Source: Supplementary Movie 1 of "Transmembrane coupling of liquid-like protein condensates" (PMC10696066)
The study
The authors build arrays of freestanding planar lipid membranes across the holes of a gold electron microscopy grid and use them to study how membrane-bound proteins behave on one or both membrane surfaces. This is a cell-free reconstitution.

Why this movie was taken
It is part of the basic description of the system, in the section where protein binds significantly only to the top membrane surface. The protein is the his-tagged RGG domain of LAF-1, which phase separates in solution only above about 10 µM; here 1 µM is added. It attaches to the membrane through histidine-nickel binding. Green is Atto 488 on RGG, so brightness reflects the amount of protein. The membranes are 75 mol% DOPC and 25 mol% DGS-Ni-NTA, plus 0.5 mol% Texas Red-DHPE, a lipid probe; only green is seen in the frames supplied. Buffer: 25 mM HEPES, 100 mM NaCl, pH 7.4. A single field shows several hexagonal holes, each about 100 µm across, imaged by spinning disk confocal. The printed clock is time since protein addition, from 1 to 15 min over 15 frames. Scale bar 50 µm.

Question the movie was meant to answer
How is the bound protein distributed over each membrane after it is added, does that distribution change with time, and is it alike from hole to hole?

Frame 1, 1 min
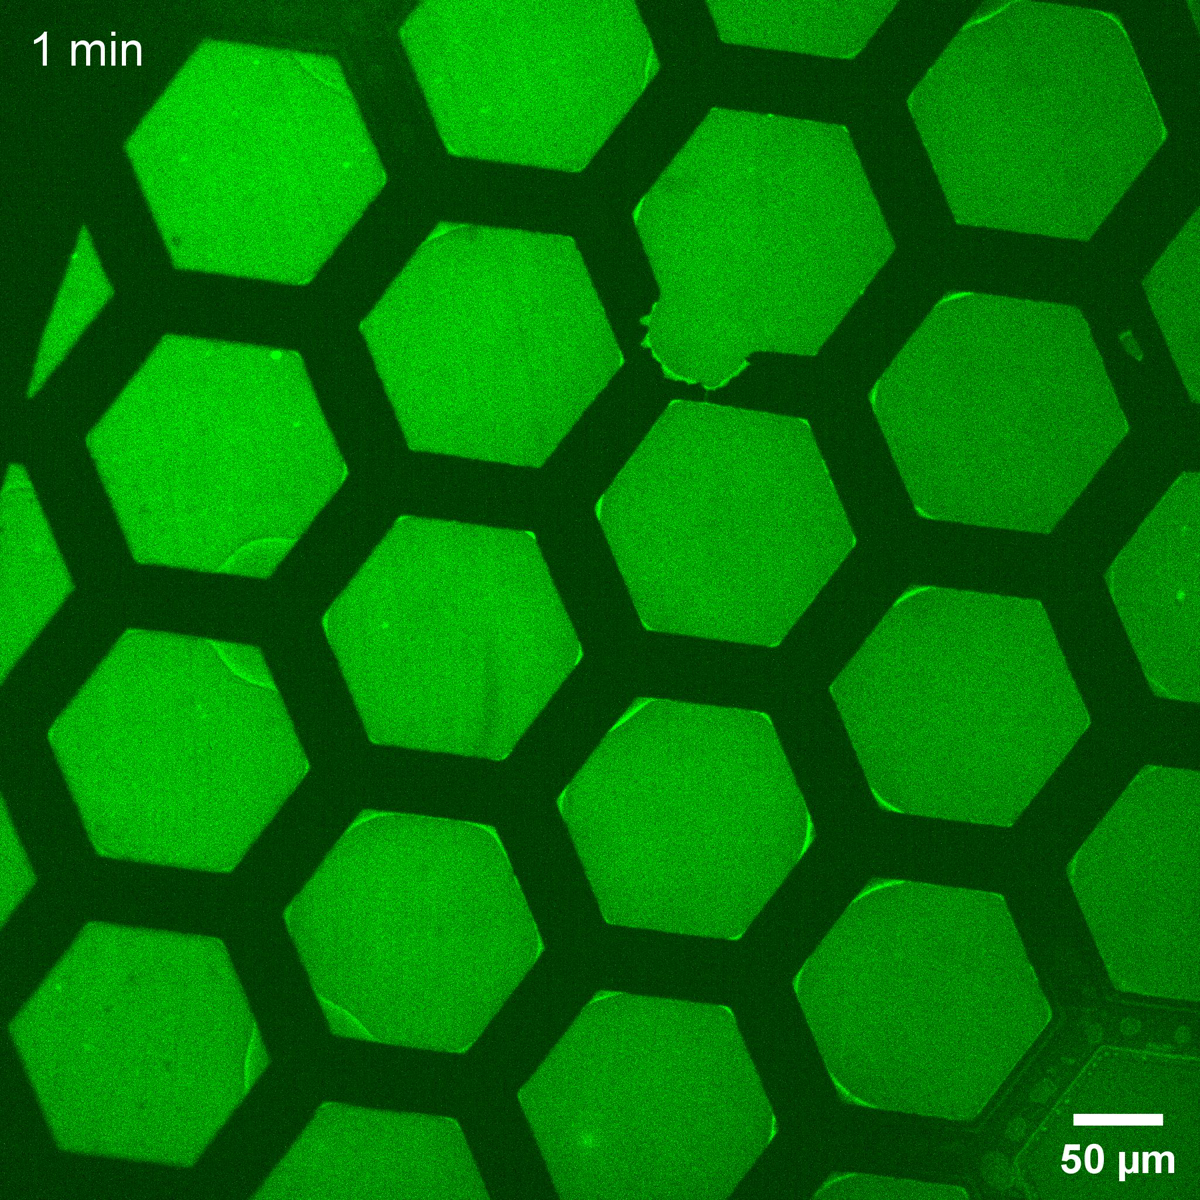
The system is a cell-free membrane that recruits a phase-separating protein. Fluid DOPC bilayers span the holes of a gold grid, and a quarter of their lipids carry nickel chelated by NTA headgroups, which capture the his-tag of RGG, the disordered, arginine- and glycine-rich domain of LAF-1, a P-granule helicase. At 1 µM, RGG is too dilute to condense in solution, but binding crowds it into a thin layer where tethered molecules can diffuse and meet. The experiment asks whether weak attractions between RGG chains then separate this layer into protein-rich and protein-poor regions, with protein mainly on the top face.

One minute after addition, RGG already appears to coat the membranes: Atto 488 signal fills nearly every hole and is almost absent over the bars, though some may come from unbound protein in solution. The layer looks like a single phase, even across each hole apart from a few specks, with no resolved domains; smaller clusters could escape detection. Brighter crescents at some corners and edges probably mark the thicker lipid-and-oil border where the bilayer meets its support. Membranes toward one side are brighter, from uneven protein arrival or illumination. One corner hole is much dimmer and probably lacks a normal bilayer.

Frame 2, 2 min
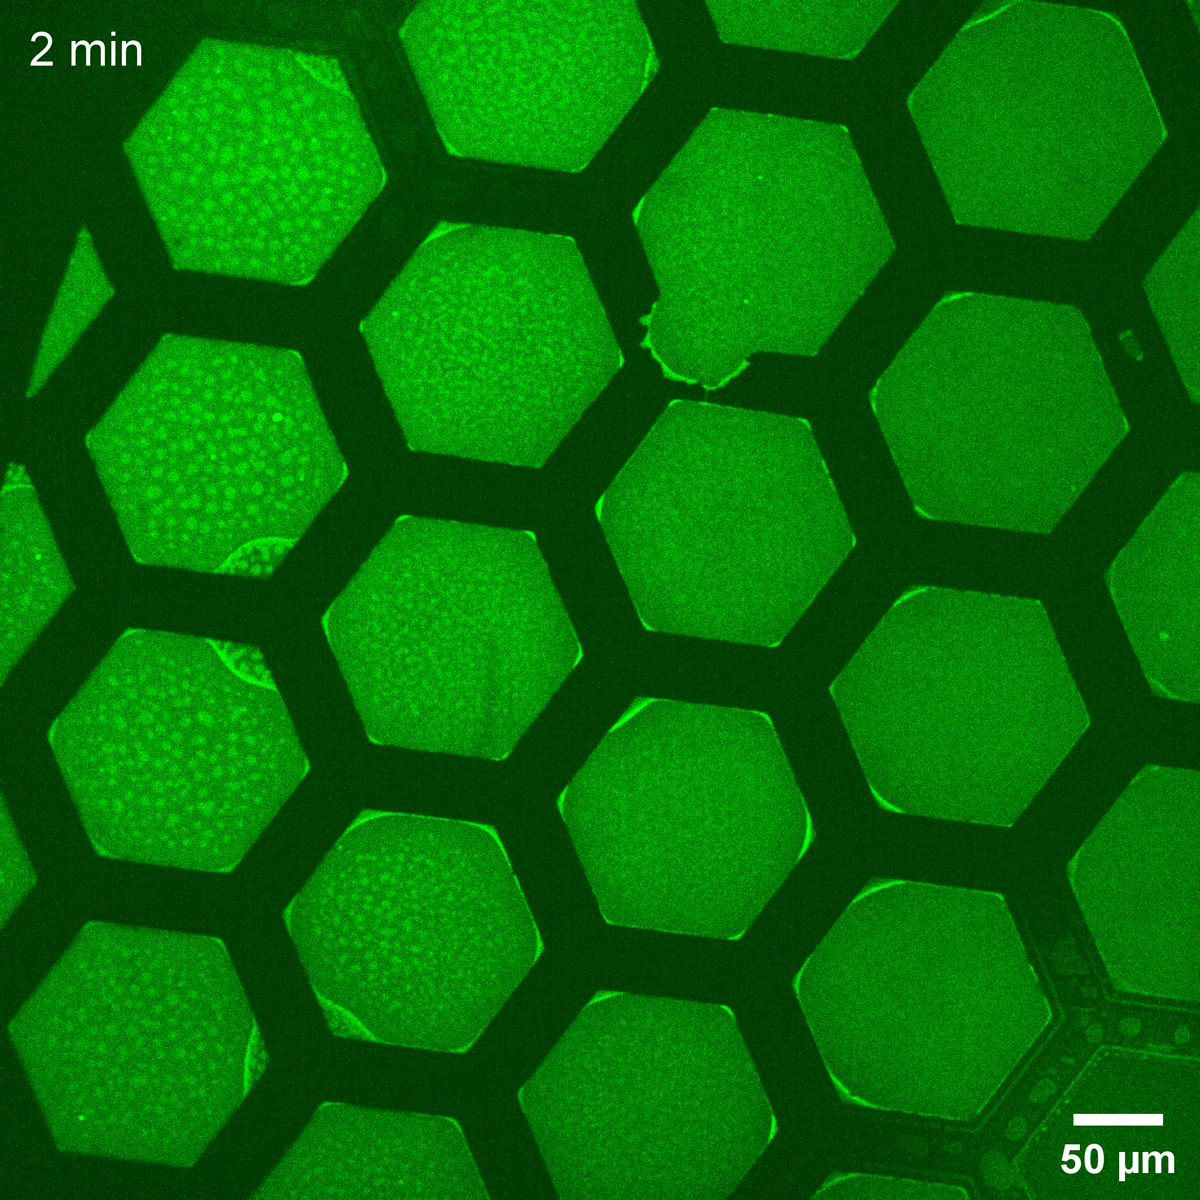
The bound RGG layer has now separated into two phases on some membranes. Within a minute, the holes along one side of the field broke up into many evenly spaced, protein-rich patches, up to about 6 µm wide, in a dimmer continuous layer. Tethered chains have probably become crowded enough there for their weak mutual attractions to outweigh mixing. Droplets settling from solution are less likely, since 1 µM is far below the threshold and no comparable patches cover most of the bars. One-minute sampling cannot tell nucleation from spontaneous demixing.

Timing follows position: patches are largest in the outer holes on that side, finer in the next holes, and unresolved on the far side. Starting brightness runs in the same direction but does not set the timing alone, because some early demixers were no brighter at 1 min than central holes that are still uniform. Protein arriving unevenly across the grid would probably explain the order. Mean signal fell in every hole, most on the early side, perhaps as unbound protein mixed away, or through bleaching.

The arc-bounded corner regions also demix, with stronger contrast, so they are protein-binding surfaces, probably lipid monolayers over residual oil.

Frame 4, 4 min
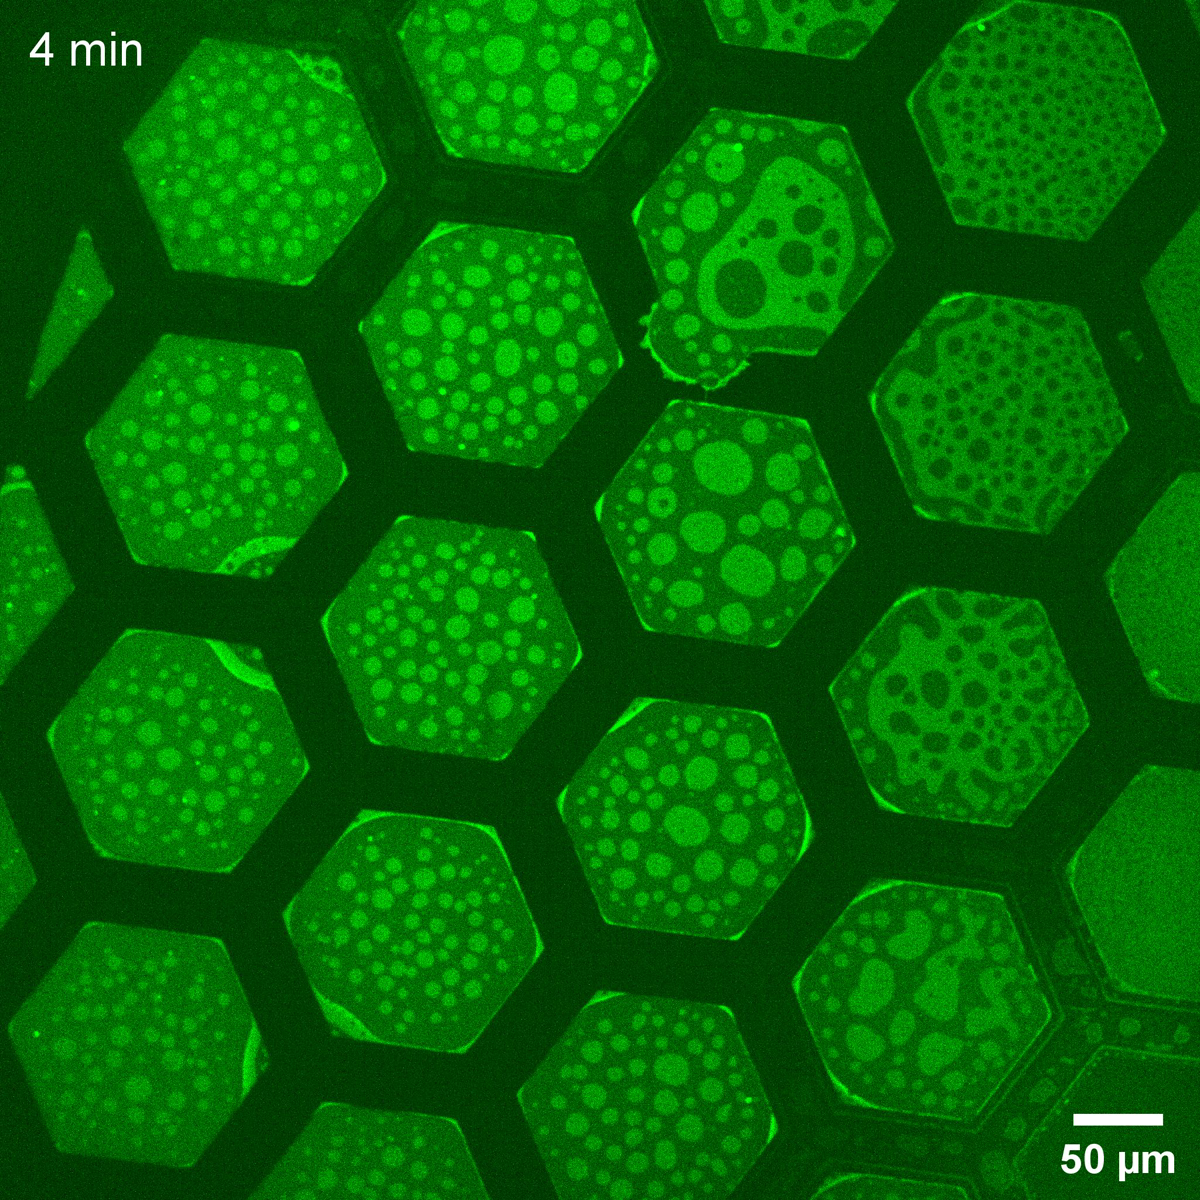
The RGG layer is now coarsening as a two-dimensional liquid, and demixing has spread to most membranes. At 3 min the middle holes held winding, branching protein-rich strips; by 4 min most had become smooth discs up to about 30 µm wide. Line tension at the phase boundary probably drives this rounding and merging, which shortens the boundary. One membrane instead formed a large island enclosing protein-poor pools.

Farther from the early demixers, demixing swept across each membrane instead of starting everywhere at once. At 3 min a fine texture was strongest on the side facing the early demixers and nearly absent on the opposite side; by 4 min it filled these holes. That direction fits protein, or mixing, reaching the membranes from one side. The texture was winding and connected in two holes but closer to scattered protein-poor spots in two others, so the demixing mechanism stays open. The spotted pair are now mostly protein-rich, with round protein-poor holes; of the others, one is a perforated, branching network and one holds irregular islands. The outermost membranes remain largely unresolved.

The phase proportions thus differ between holes, from about a quarter protein-rich in some early demixers to about two thirds in late ones, implying different overall compositions. Because the early, brighter membranes have the smaller protein-rich share, early brightness is a poor guide to bound amount; illumination or unbound protein may contribute.

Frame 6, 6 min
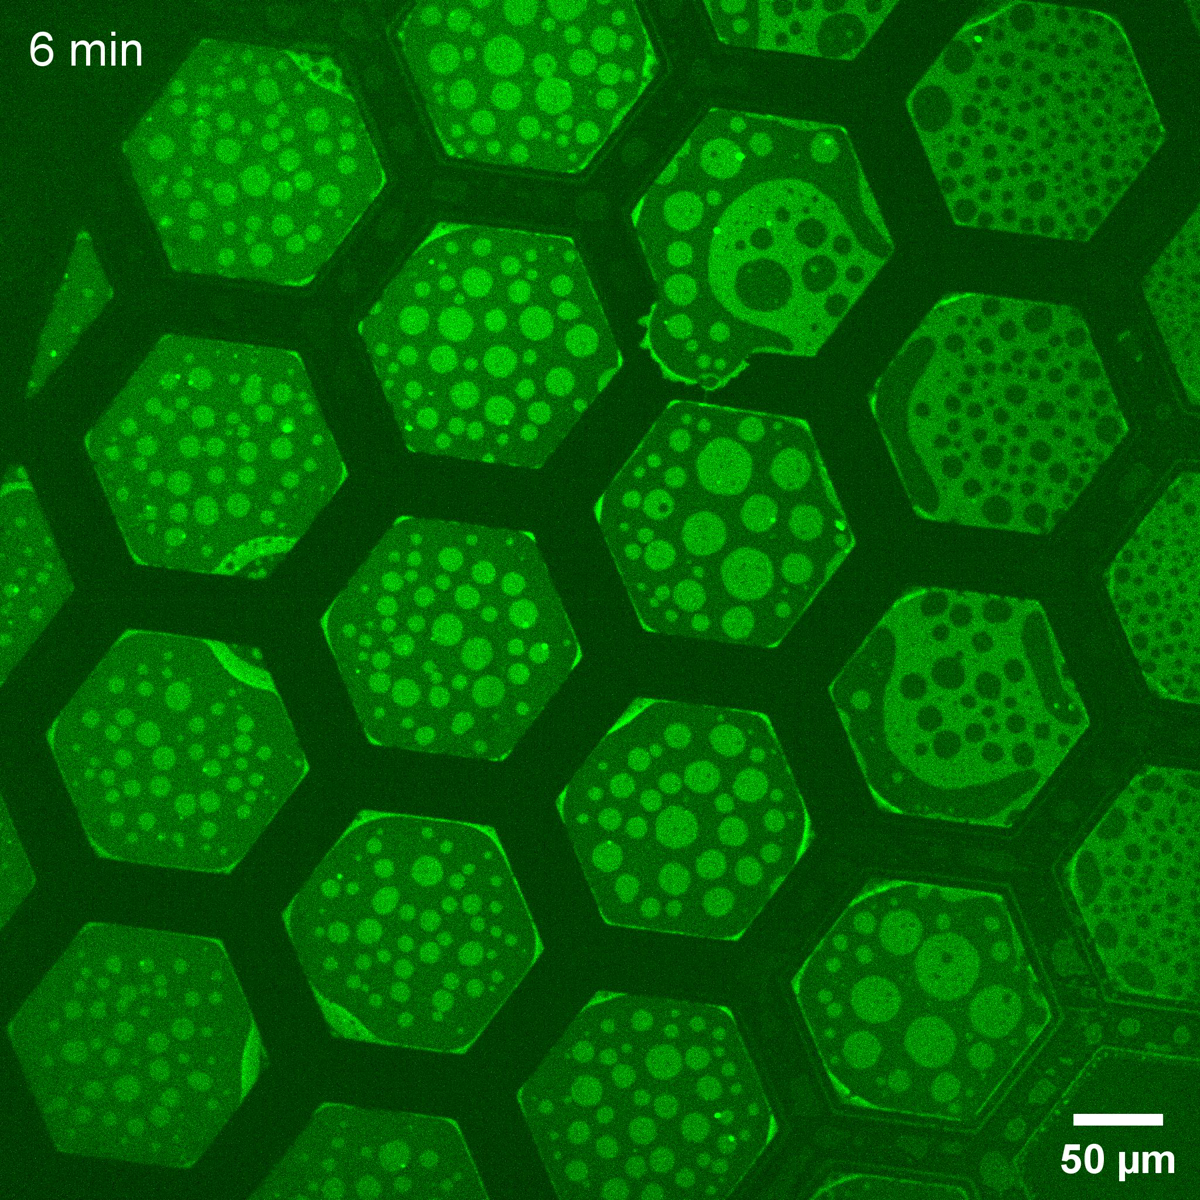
The remaining uniform RGG layers have now demixed, so nearly all intact membranes carry two phases, and coarsening dominates. The outermost membranes filled with small protein-poor discs in a protein-rich continuum by 5 min, extending the trend that later demixers have the larger protein-rich share. Slower arrival alone does not explain that inverted layout; bound amount or lipid composition probably differs too.

Both phases still flow as liquids. Branched strips in one membrane became round discs within a minute; paired discs caught touching at 5 min in a middle membrane were one disc at 6 min. Shape therefore relaxes quickly, while neighbouring discs often persist apart, so further growth is probably limited by slow encounters or by exchange of protein between domains. In several protein-rich membranes, the protein-poor phase gathers as crescents along the border, perhaps because that border favours it. The large protein-rich island rounded on one side but spread to the opposite edge, so edge contact can also favour the protein-rich phase.

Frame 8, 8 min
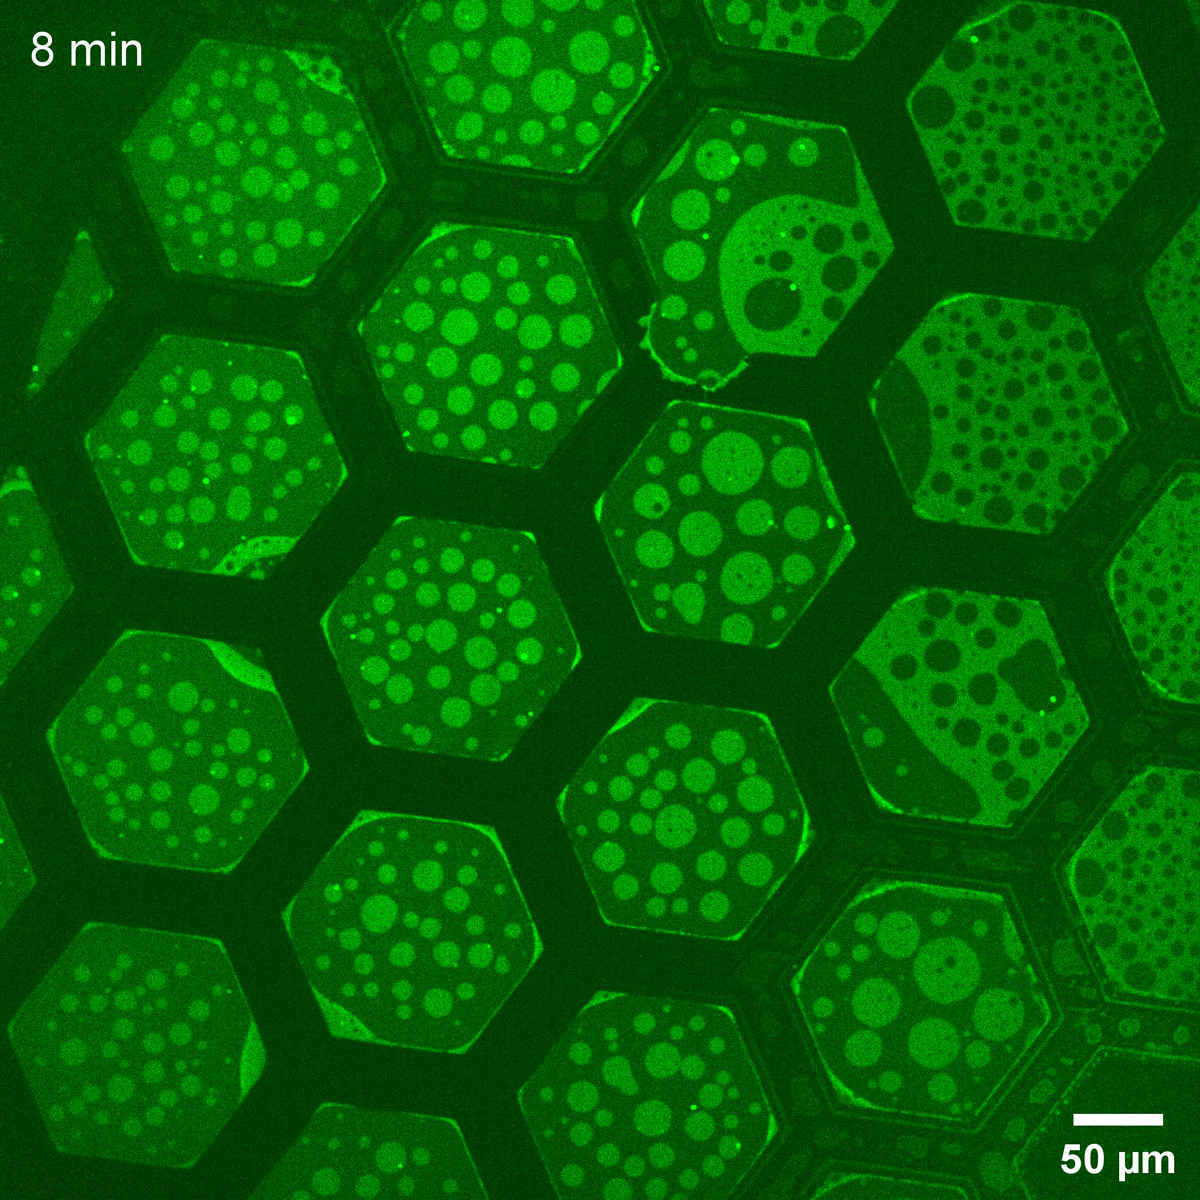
The RGG layer keeps coarsening, mainly by liquid coalescence, with little obvious change in phase proportions within each membrane. In a central membrane, a small protein-rich disc beside the largest one was joined to it by a neck at 7 min and fully absorbed into a rounder, larger disc by 8 min. Pear-shaped discs in other holes are probably mergers still relaxing. Line tension would pull each pair into one circle, against drag from the membrane and surrounding water. Both phases dimmed slightly while the brightness difference between them held or grew, so the fading is probably mostly loss of unbound protein rather than bleaching, which would shrink that difference.

Protein-poor crescents in two protein-rich membranes retracted along the border into shorter, thicker segments, one now bounded by a nearly straight line across the hole. This weakens my suggestion that the border favours the protein-poor phase: contact looks closer to neutral, so shortening the boundary wins. The large island also lost its separating crescent and settled against the edge.

Tiny protein-poor dots sit inside some rich regions. Several were already there by 4–5 min, as the branching patterns closed up, so some were probably trapped then; secondary demixing could add others, but they lie near the resolution limit.

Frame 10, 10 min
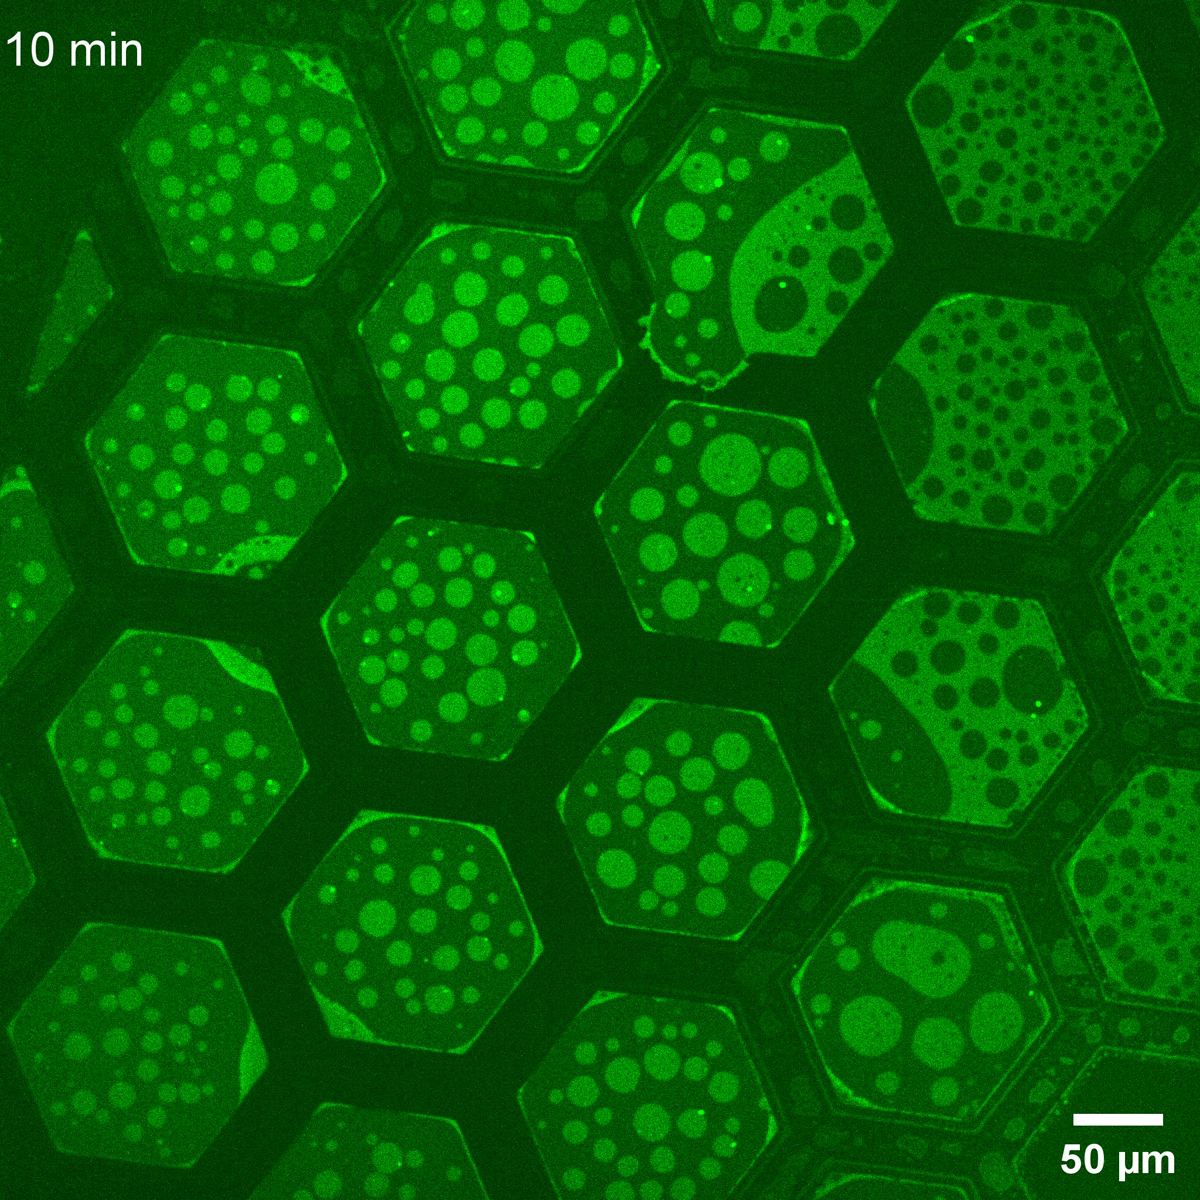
Coarsening of the RGG layer continues by merger, and merged domains still relax toward circles. In one central membrane, the pear-shaped disc of 8 min was round by 9 min, confirming it as a relaxing merger. In the membrane holding the largest discs, an oval disc of 9 min was nearly round at 10 min. Another took up a small neighbour by 9 min and then fused with the biggest; the product is still bean-shaped, about 55 µm long. Drag from lipid and water should grow with domain size, but this one shape could equally mean that the discs fused shortly before the frame.

The protein-poor phase relaxes as well: an irregular pool rounded into a disc, and one border crescent retracted into a compact cap. A protein-poor pocket drifted to its disc's rim and disappeared, probably expelled. The large island lost its hooked tip and now ends in a smooth arc between two edges.

The protein-rich membranes coarsen unevenly. In one of the last to demix, the protein-poor pools fell from about 34 to 24 since 8 min, while two neighbours that demixed a little earlier kept most of theirs. A more viscous continuous layer could slow enclosed pools, but would have to differ between these membranes.

